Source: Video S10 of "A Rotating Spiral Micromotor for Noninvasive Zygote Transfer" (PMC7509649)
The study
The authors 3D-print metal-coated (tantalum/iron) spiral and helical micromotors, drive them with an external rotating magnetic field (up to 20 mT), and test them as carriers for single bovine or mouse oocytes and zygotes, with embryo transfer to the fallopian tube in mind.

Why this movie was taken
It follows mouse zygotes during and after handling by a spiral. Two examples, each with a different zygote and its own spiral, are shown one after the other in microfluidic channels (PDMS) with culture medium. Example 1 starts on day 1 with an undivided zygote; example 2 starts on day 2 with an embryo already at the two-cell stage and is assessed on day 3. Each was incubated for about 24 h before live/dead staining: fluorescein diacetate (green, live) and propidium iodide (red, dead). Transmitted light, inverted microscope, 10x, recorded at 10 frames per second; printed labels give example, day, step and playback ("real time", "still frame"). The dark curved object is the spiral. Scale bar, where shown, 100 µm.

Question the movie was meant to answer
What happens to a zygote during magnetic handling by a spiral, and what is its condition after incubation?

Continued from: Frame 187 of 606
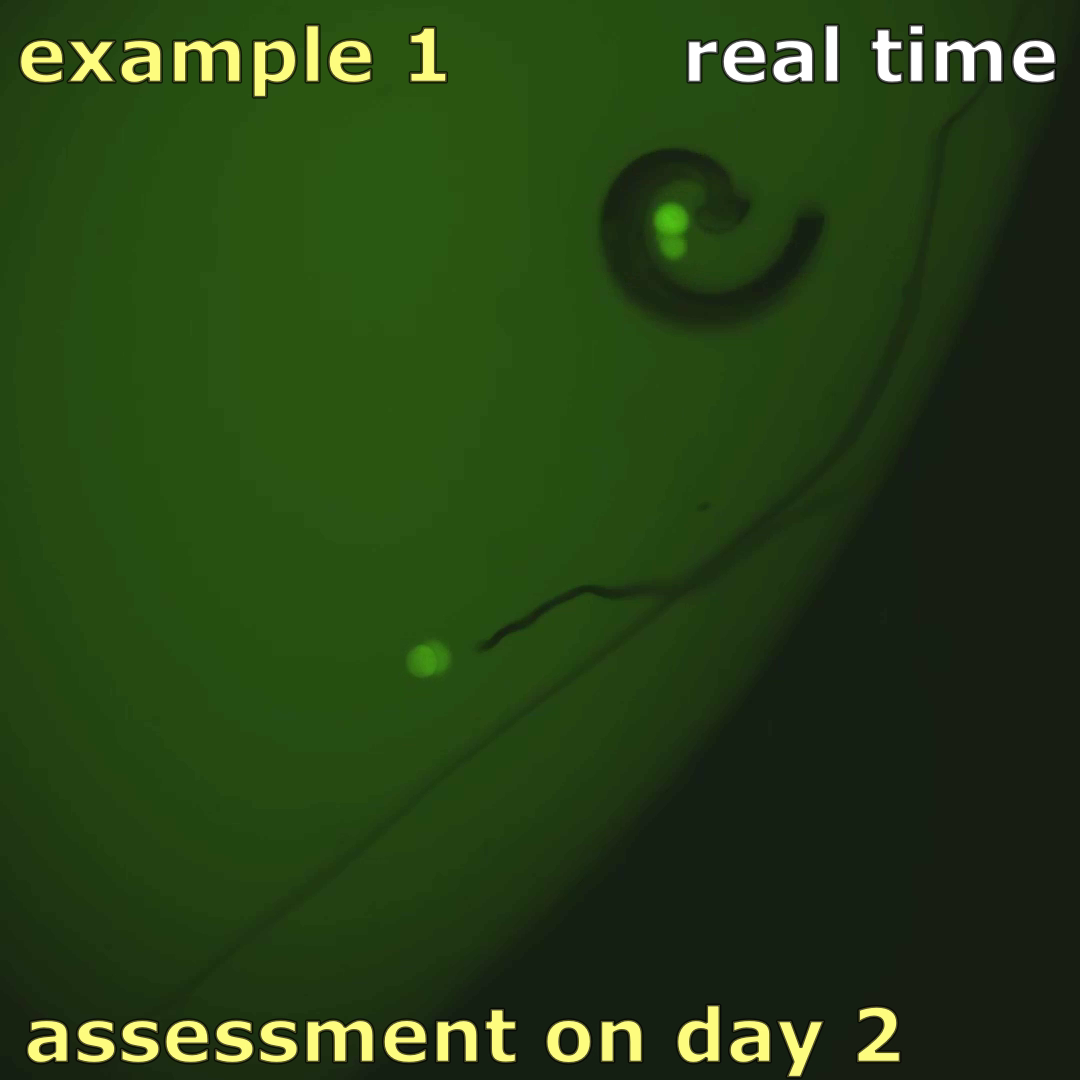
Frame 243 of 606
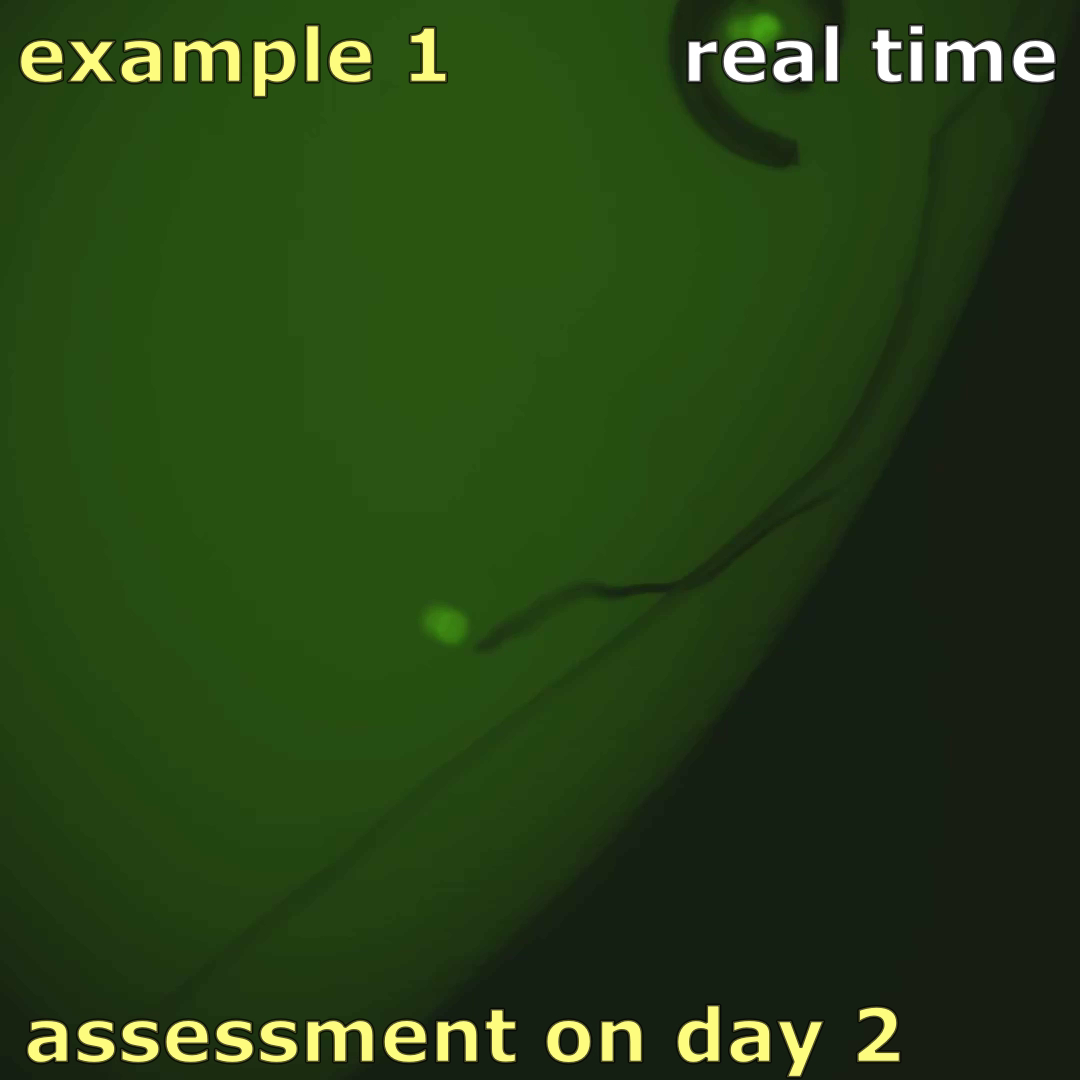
The day-2 embryo now travels as settled cargo: over about five and a half seconds the spiral turns and carries it roughly one spiral diameter, partly out of view. The spiral keeps turning with its free end leading, the sense that swept the embryo inward, and the embryo stays deep in the coil. The brighter and dimmer lobes keep nearly the same place and order beside the inner tip, turning with the coil rather than rolling inside it. So the embryo is held firmly in this sense of rotation, although it slid outward in the other; the pocket's shape and light contact probably help. Little sliding shear should reach it here.

Both lobes keep their fluorescein and stay together, so no membrane rupture is evident. The blur and dimming along the way come with focus change and are not evidence of dye leakage, though the bright medium could mask a slow leak.

The free two-cell embryo drifts only about its own length, with its lobes still paired and fluorescent. A weak current probably moves it. Propidium iodide remains unshown.

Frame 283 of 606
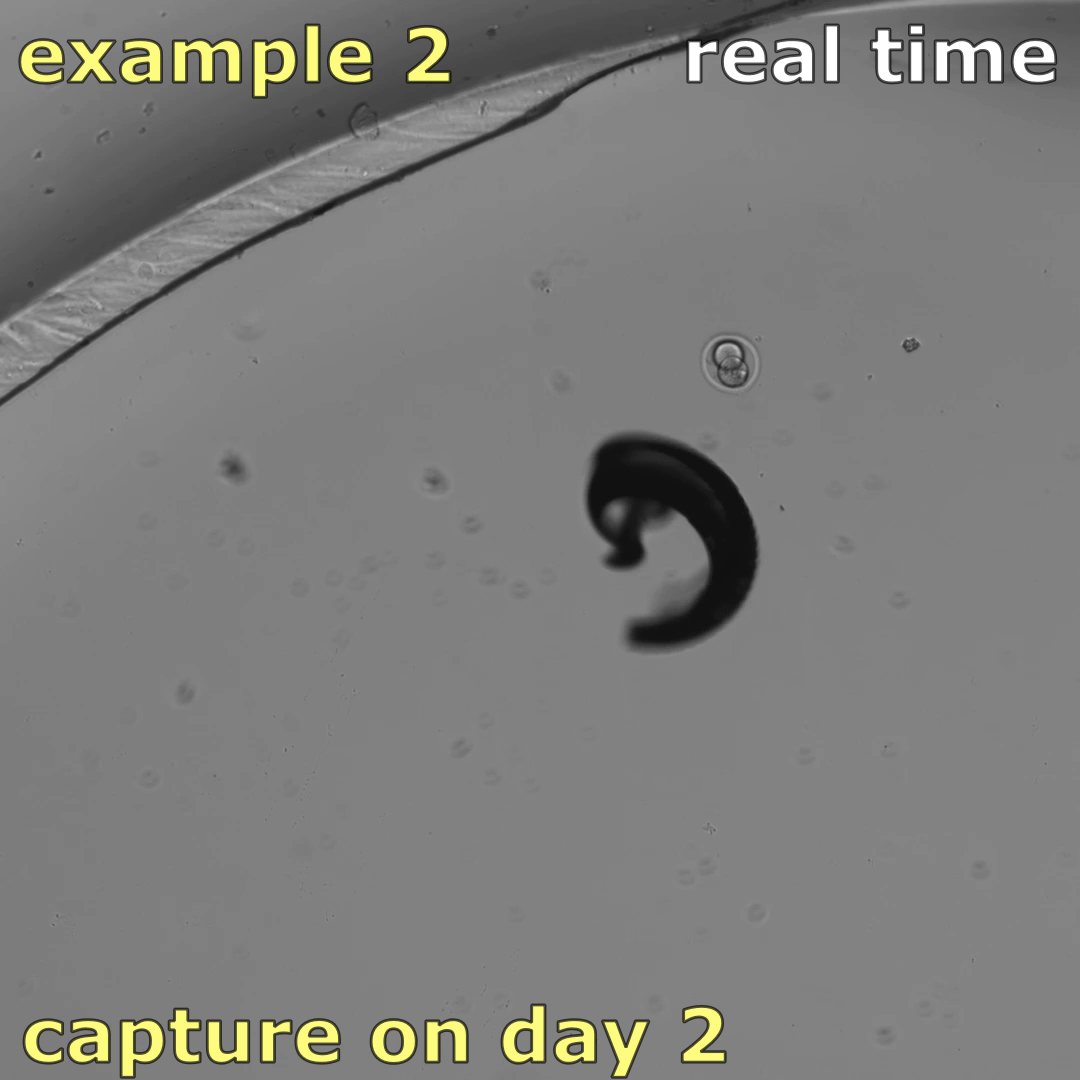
The first example ends in transmitted light with a clear two-cell embryo in the coil. Its two blastomeres are similar in size, each about 60–65 µm at its widest, and press together along a broad face. They rest in the pocket by the projection, with the coil in nearly the pose it had after capture, so the zygote probably divided there during incubation.

This does not match the stained embryo, which just before was still fluorescent in the turning coil and had one large and one smaller lobe. A free embryo in the same field has that uneven pattern, with a small body in its cleft, while the free embryo during staining had two similar lobes. The two embryos may therefore have changed places between clips, whose order is not shown. Both retained fluorescein, so either would be alive; no propidium iodide result was seen.

Example 2 now starts with a different embryo, free outside its spiral and already past first cleavage. Two blastomeres, each about 46 µm across, overlap in projection inside a round zona with ample perivitelline space. In mouse embryos generally, cleavage divides the egg's cytoplasm without growth, and the two-cell stage is when the major activation of the embryo's own genome occurs. Further cleavage by day 3 would test development better than dye retention.

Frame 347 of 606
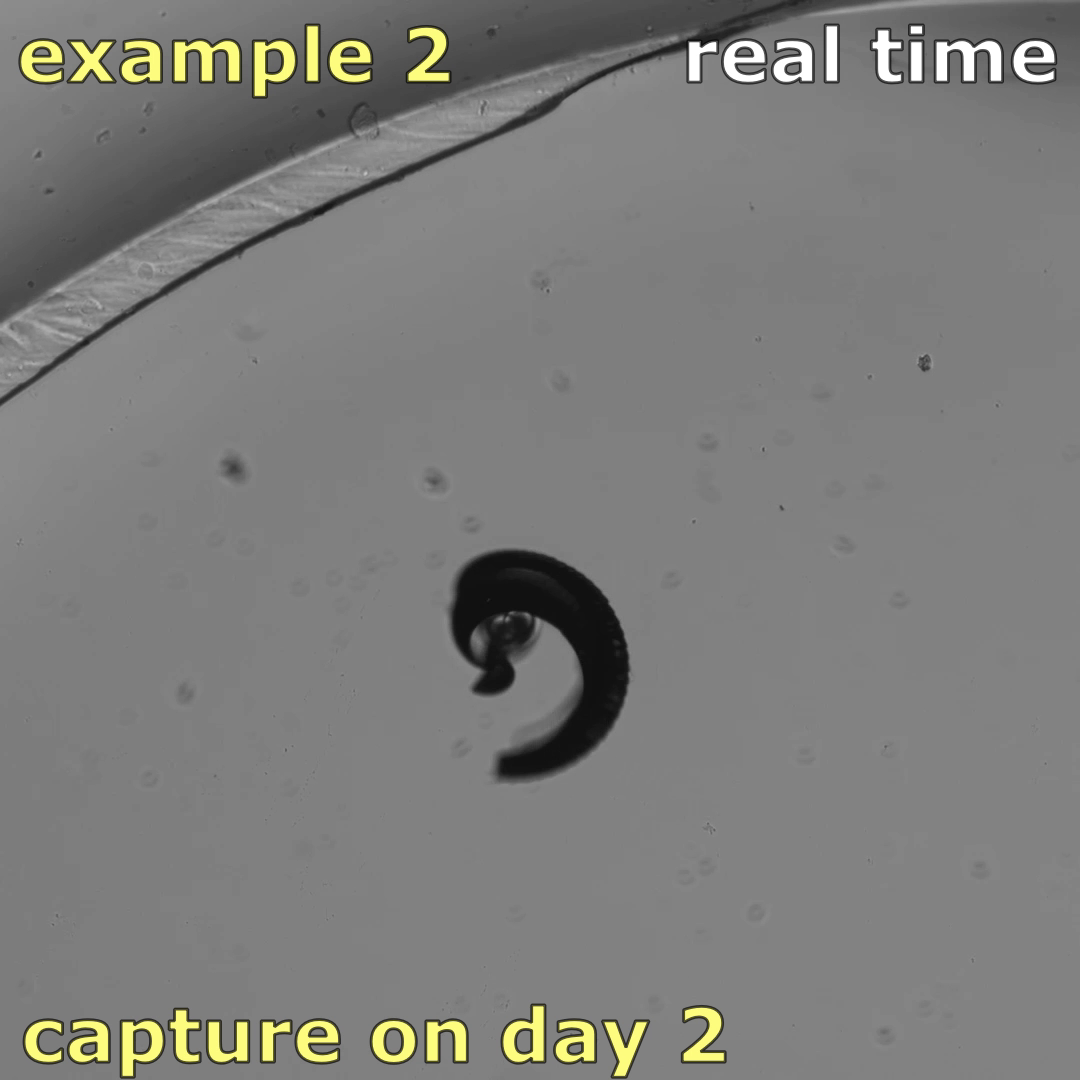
The two-cell embryo is captured passively and becomes cargo. Within about a second it lies against the outer arm in projection, and a second later it is deep in the coil, beside the inner tip. For the next four seconds or so it keeps that place while the coil turns and travels, ending roughly six embryo diameters from where it started. As with the zygote, the pocket probably holds it, so it should slide little against the wall.

The zona still looks round where it can be seen, and two lobes remain together inside it. That matters because mouse blastomeres generally do not compact into a tightly adherent mass until about the eight-cell stage, so the zona does much of the holding at two cells. The coil hides part of the embryo, and the lobes' changing brightness is optical, so brief squeezing could be missed. No further division is seen or expected within seconds, and viability remains untested.

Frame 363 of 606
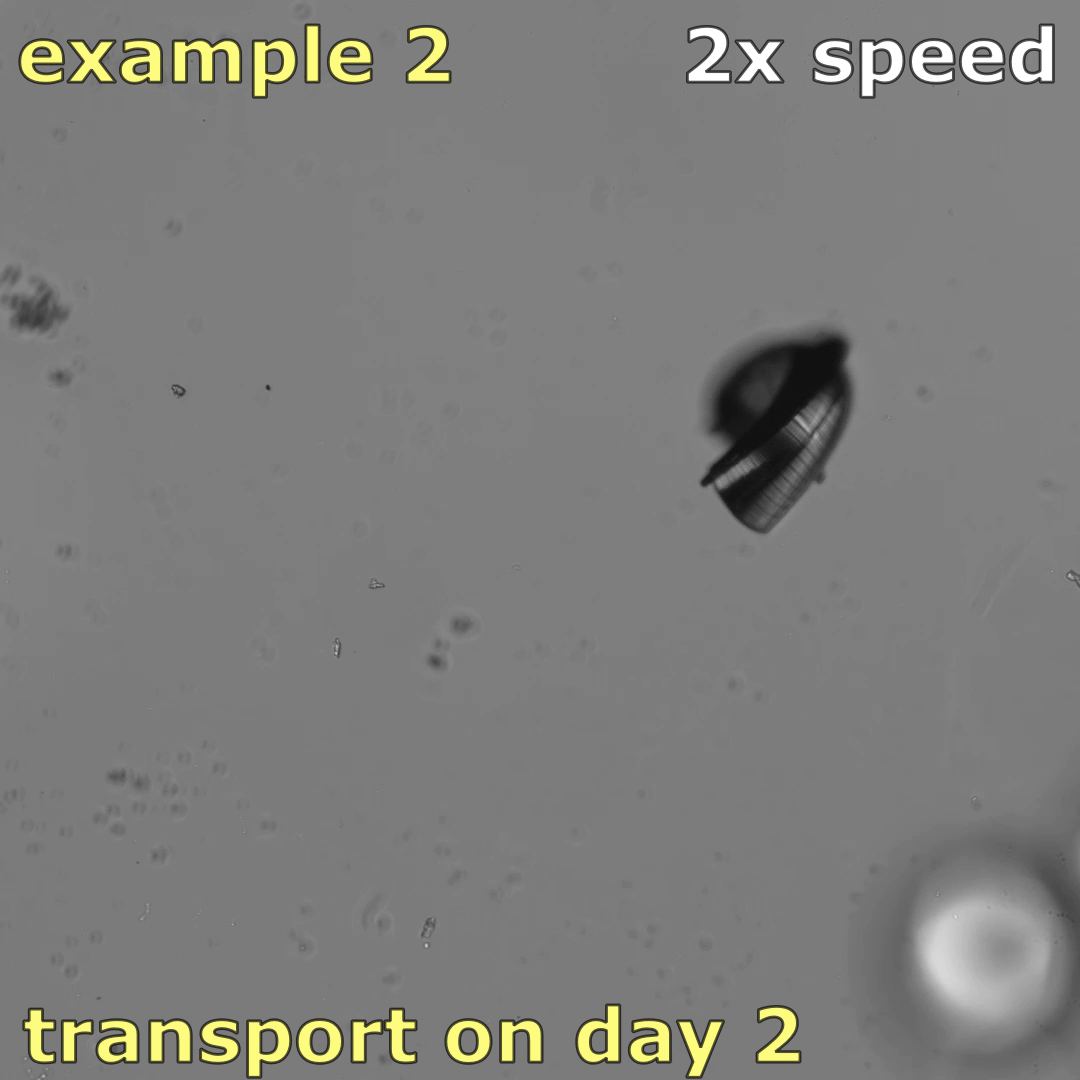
The two-cell embryo is still in the coil when transport resumes after a cut, and two bright lobes show beside the inner tip, so both blastomeres appear to be together. The spiral then tips steeply onto its side and travels on, about eight embryo diameters over this stretch. Its walls hide the embryo for most of the way, so continued carriage is inferred: no embryo is left free along the path. The paler patch inside the tilted coil could be the embryo or just the open lumen.

This posture probably tests retention harder than flat turning, because an embryo slightly denser than medium tends to settle toward whichever wall is lowest. It may therefore roll or shift out of sight, which limits my earlier inference of little sliding to the visible stretches. Reorientation itself is probably tolerable, since mouse embryos also tumble in the oviduct. Zona shape and blastomere integrity cannot be judged until the embryo reappears.

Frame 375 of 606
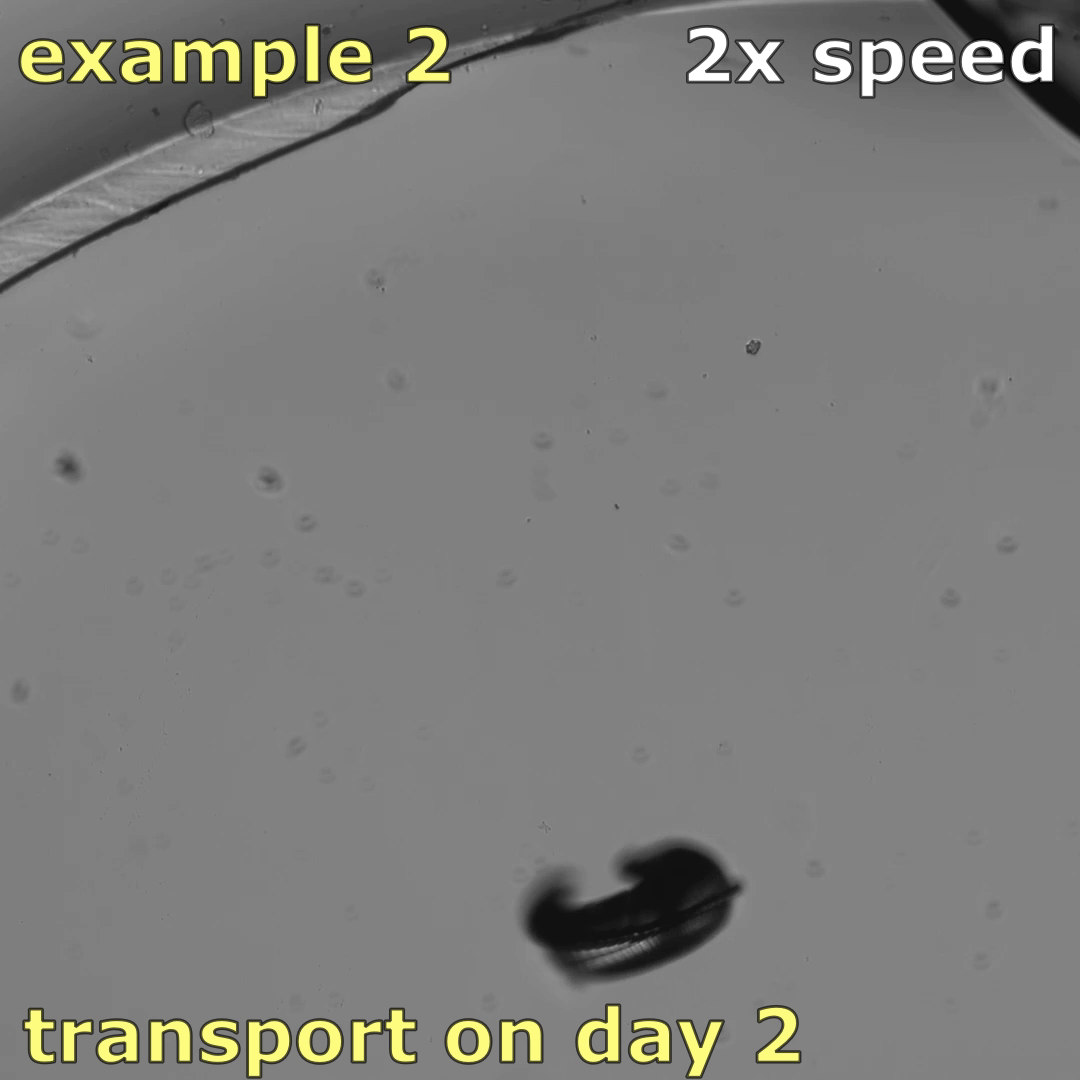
The two-cell embryo is probably still aboard and is being tumbled with its carrier. The spiral tips repeatedly between steep and more open postures and reaches an area near the channel wall. The embryo is at best glimpsed: midway, a bright spot inside a curved pale edge shows in the inner curl, as a blastomere behind its zona would look. It is too brief and partial to identify, and in the other postures no zona or pair of blastomeres is distinct. In the last one the embryo may lie hidden behind the metal-coated wall. Because the surroundings also change abruptly, my earlier argument that no embryo was left along the path cannot be extended here.

The large blurred round bodies passed on the way show no zona or blastomeres and lie at another focal height, so they are probably droplets or bubbles rather than the lost embryo.

In other work, mouse embryos died after hours of sustained shear, with the zona giving some protection. Brief tumbling is probably milder, but the shear here is unmeasured, and neither retention nor integrity is confirmed yet.

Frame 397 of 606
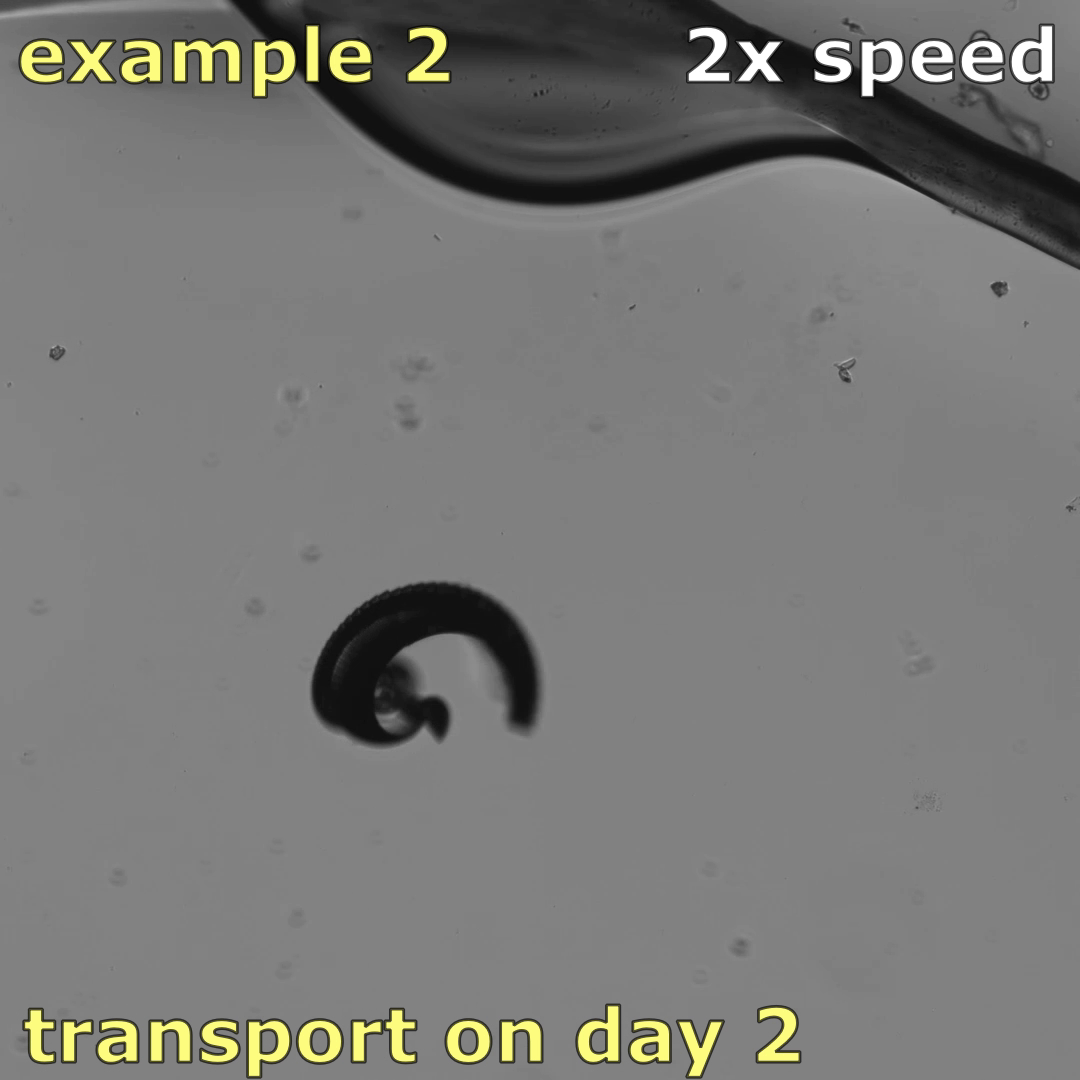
The two-cell embryo is still aboard. In several open postures a rounded body lies in the tight inner curl beside the inner tip, and in two of them a curved pale edge wraps around it, as the zona would. In another, two rounded lobes show through the opening, and at the end the body is mottled and darker but in the same place. It has therefore turned with the carrier while the spiral tumbled and travelled about two and a half of its own diameters past settled debris. This removes most of my doubt about retention.

Surrounding curvature on several sides would explain why the embryo stays in when the coil tips, since no wall orientation then leaves it a direct way out. Enclosure should also screen it from the outer flow, although contacts with the wall remain possible.

Only parts of the zona and blastomeres show at any one moment. The dark, uneven look at the end probably comes from shading and defocus, so it is not evidence of degeneration; viability remains untested.

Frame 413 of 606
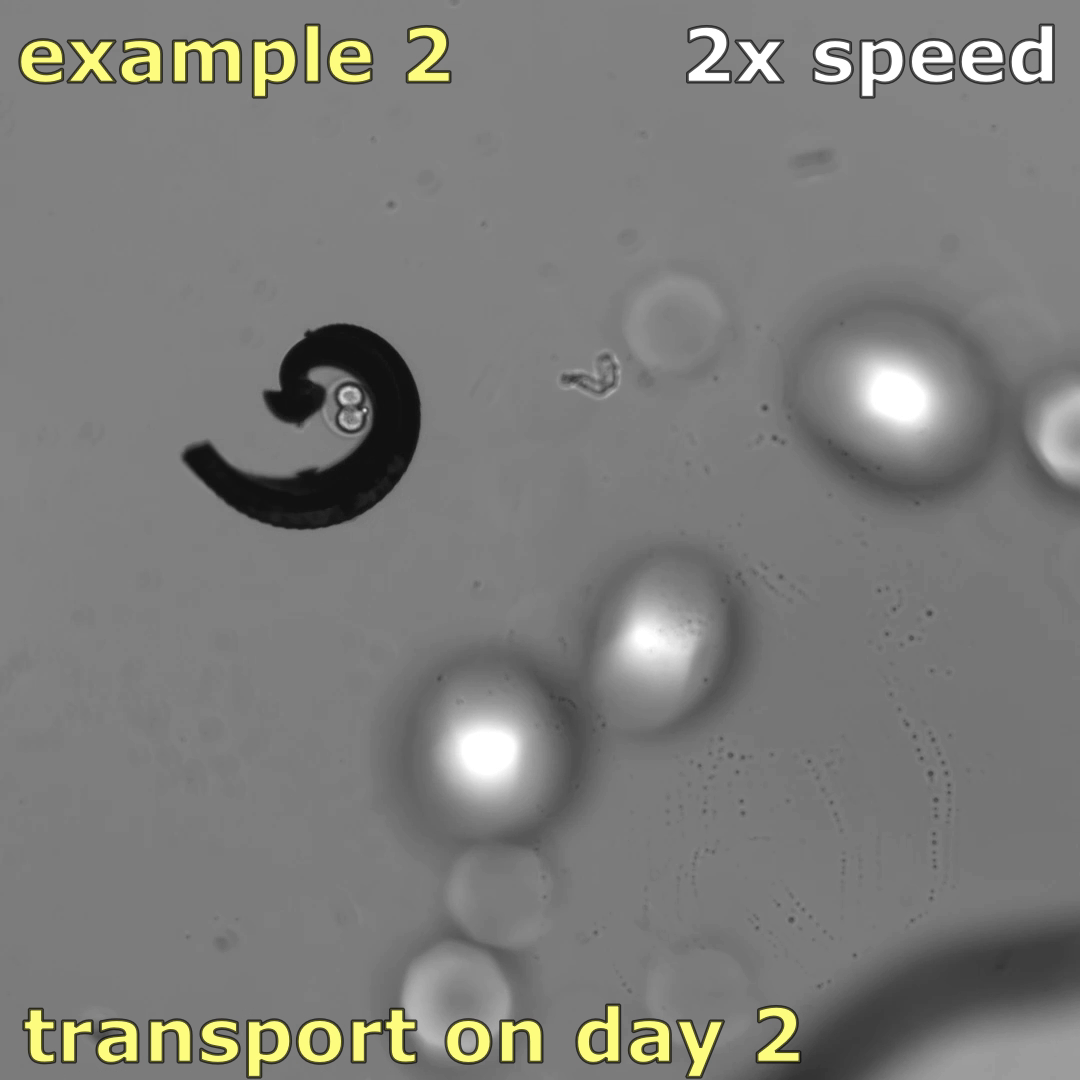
The two-cell embryo has survived the tumbling in visibly good form. The spiral rolls through several steep postures that hide its cargo. When it lies flat again, after a jump in the field that leaves part of the route unseen, the embryo sits in the pocket between the inner tip and the inner face of the turn. This settles my doubt about retention and supports shading and defocus, not degeneration, as the cause of its earlier dark look.

Two smooth, similar-sized blastomeres now lie side by side, touching along one short face, inside a round zona with open perivitelline space. Neither shows swelling, blebbing or collapse, so the zona has probably kept wall contacts off the cells. A tiny bright body at the cleft between them is probably a polar body; in mouse embryos it often lies near the first cleavage plane.

Intact shape fits working membranes, but viability and further cleavage still await day 3.

